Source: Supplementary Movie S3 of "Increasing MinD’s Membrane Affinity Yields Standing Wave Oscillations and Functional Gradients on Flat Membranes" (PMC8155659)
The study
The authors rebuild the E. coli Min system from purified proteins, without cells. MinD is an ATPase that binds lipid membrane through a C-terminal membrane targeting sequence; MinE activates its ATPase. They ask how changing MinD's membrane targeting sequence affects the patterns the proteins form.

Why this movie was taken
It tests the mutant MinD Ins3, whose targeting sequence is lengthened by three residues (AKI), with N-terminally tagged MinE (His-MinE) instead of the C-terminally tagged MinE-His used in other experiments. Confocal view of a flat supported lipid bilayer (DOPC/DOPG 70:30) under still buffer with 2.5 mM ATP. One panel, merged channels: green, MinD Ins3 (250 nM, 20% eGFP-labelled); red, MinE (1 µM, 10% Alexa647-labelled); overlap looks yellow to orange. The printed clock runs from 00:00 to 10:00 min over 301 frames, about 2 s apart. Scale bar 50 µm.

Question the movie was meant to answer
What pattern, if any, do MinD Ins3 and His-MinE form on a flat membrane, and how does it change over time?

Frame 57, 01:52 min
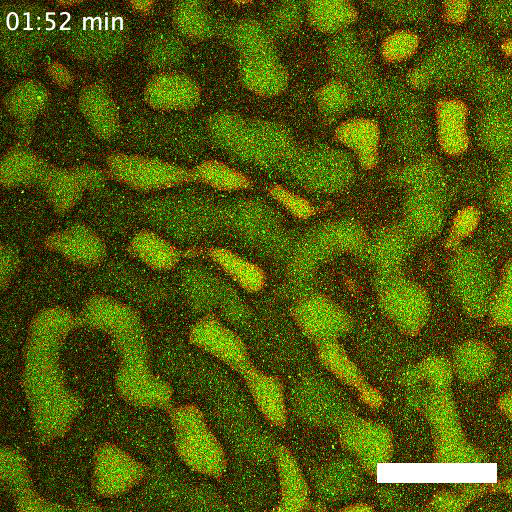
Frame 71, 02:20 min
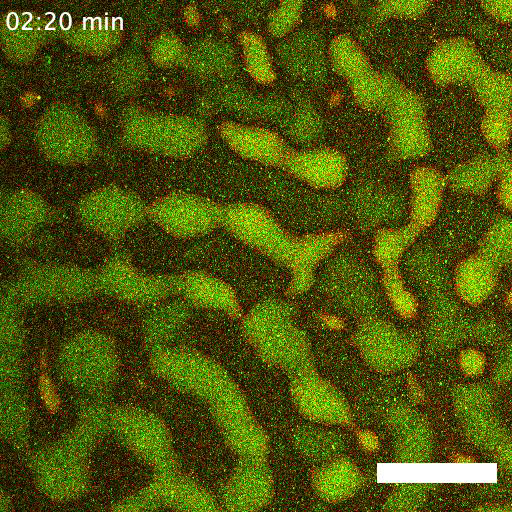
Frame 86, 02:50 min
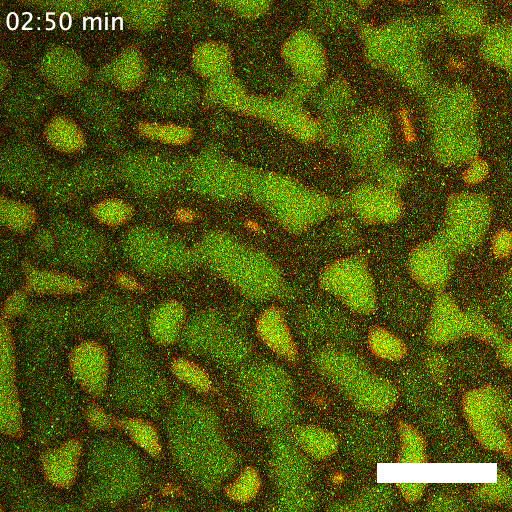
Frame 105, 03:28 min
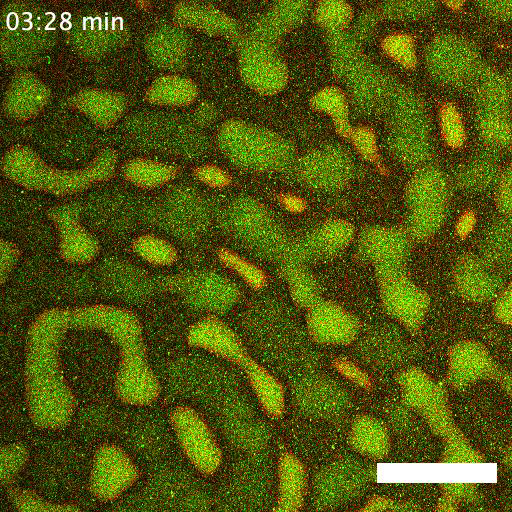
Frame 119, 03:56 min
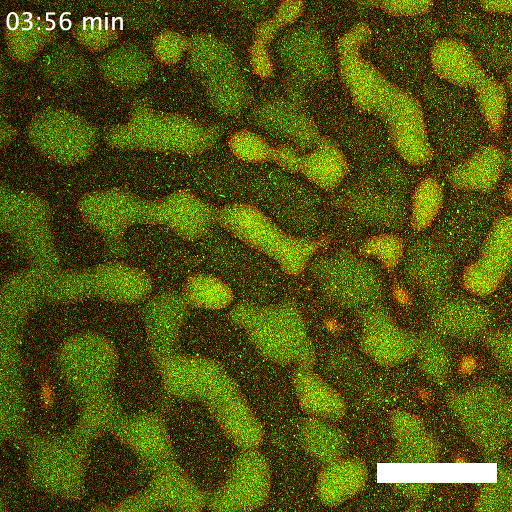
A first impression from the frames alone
One site matures from a horseshoe into a disc-and-ring oscillator, then gains a second ring sharing its wall. Seen: MinD surrounds the same hollow as a horseshoe (01:52), arches (03:28, 05:02), paired arms (06:34), and then a nearly closed or closed ring (08:06, 09:32). The domain inside becomes a rounder, isolated disc of about 27 µm at 08:32. By 09:24 a second hollow below is nearly enclosed by the same strand, while the interval stays 91–94 s. Inference: this may be slow ordering towards a target-like or cellular standing pattern. The earlier notes treat these shapes as interchangeable variants, but the sequence may have a direction. The 06:34 paired arms break a simple trend, and one site is weak evidence.

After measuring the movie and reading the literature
Oscillating protein horseshoe closes into a ring
In a blinking bacterial protein pattern on a flat membrane, one horseshoe-shaped patch closed into a ring around a round spot for two cycles, but two other rings in the same field did not last to their next cycle, so slow irregular rearrangement explains it better than maturation.

The proposed direction failed the one test this movie allows: of three large rings that closed in the field, two were not closed at their next matched phase. The better test, many fields for an hour, cannot be run here.

On this membrane, MinD Ins3 and His-MinE alternate between neighbouring patches, a full cycle taking 90-96 s. At lower left a horseshoe of MinD ends as a ring around a spot that becomes round. That change is real. At the same phase of seven cycles the largest gap was 50, 55, 60, 50, 35, 10 and 15 degrees, and the barrier around the hollow was 0.19-0.31 in five cycles, then 0.57 and 0.46. The spot's circularity reached 0.93. There was no drift, repeated frame or loss of green signal.

It is a late step and not a steady maturation. The stalk joining the spot to its neighbours first thickened, from 0.38 to 0.72 of spot brightness, then thinned to 0.20. The reported second ring is not there: neither adjoining hollow closed beyond background, though the lower one lies near the image edge and is hard to judge.

Elsewhere, a ring at (61,133) closed in one cycle and was plainly open in the next. One at (196,442) rose and fell, depth 22, 8, 40, 12; by eye its last state is less clear, because its hollow was already refilling. Against my reading, all three large rings that pass a strict threshold came after frame 205, so a weak late bias remains possible. With laxer thresholds, enclosures come and go from the start. The whole field also rearranges: each cycle resembles the last at about 0.89, the sixth resembles the first at 0.43.

So I read this as irregular remodelling of a standing wave (about 75%). The mechanism is untested. Ring closure and spot detachment may be one event seen in the two half-cycles, but that rests on one site, and in the first cycle the stalk was thin while the ring was open. S1 and S4, both without His-MinE, show no lasting large disc-and-ring.

The source paper says the standing wave's look varies in space and time, and shows this condition as stills and kymographs in Figs S4b, S5b and S7; it does not describe this event. The nearest paper opened, PMC8175580, describes Min standing wave chaos, with occupied regions continually shifted by irregular fronts. What is left as new is one site's shape history in a mutant: a new case of a known kind, of low interest.

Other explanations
1. Directed ordering to a target-like or cellular pattern (about 15%). For: closure, roundness and detachment all come late at this site, and the 3 deep large rings are all late. Against: 2 of 3 rings do not persist; ring A weakens in its last cycle (0.57 to 0.46); domain number and median circularity show no sustained trend; S1 goes by eye from strands to spots. The needed test, an hour-long recording of many fields, cannot be run.
2. Slow drift of conditions such as ATP or protein exchange reshaping domains (about 10%). For: mean red rises 75 to 82. Against: period and amplitude hold. It cannot be separated from the leading explanation or rival 1 with one field.
3. Image drift, focus or repeated frames (below 1%): a check shows none of drift, repeats or loss of signal.
4. Phase-sampling illusion: partly true, because the ring opens later within each cycle, but late closure remains at matched phase.

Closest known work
PMC8175580 (opened, passages) is nearest: in thin chambers Min proteins form 'standing wave chaos', irregular fronts continually shifting high- and low-density regions at a characteristic wavelength, also found in simulations for large bulk height at low E:D. Same: an irregular standing wave that remodels its domains. Differs: thin chambers without this MinD mutant; no neck joining or ring closure in the passages read. Left as new: only the shape history of one site and the 0.89-per-cycle shape memory in the mutant.
PMC8155659 (source, opened): same movie, general variability reported, not this event.
PMC9177070 (opened, passages): travelling against standing waves in droplets; cites the MinD mutant.
PMC5473585 (opened, passages): MinE mutants alter wavelength and modes; not this event.

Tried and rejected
Whole-field count of shallow holes: noisy, no trend. Domain masks of amplitude maps: ring detection flickered at the same site, so only the lack of a field trend is used; the S1 arm crashed and was replaced by enclosure scans. Ring counts depend on threshold: at 16-20 grey levels many enclosures, including early ones, appear and vanish; at 24 and above only three large ones plus two early, smaller, brief ones (frames 1-9 and 61-64) remain; at 42 only ring A remains. Angular closure of the lower hollow depends on the centre and the image edge. S1 period estimates (124 and 120 s) are not used.

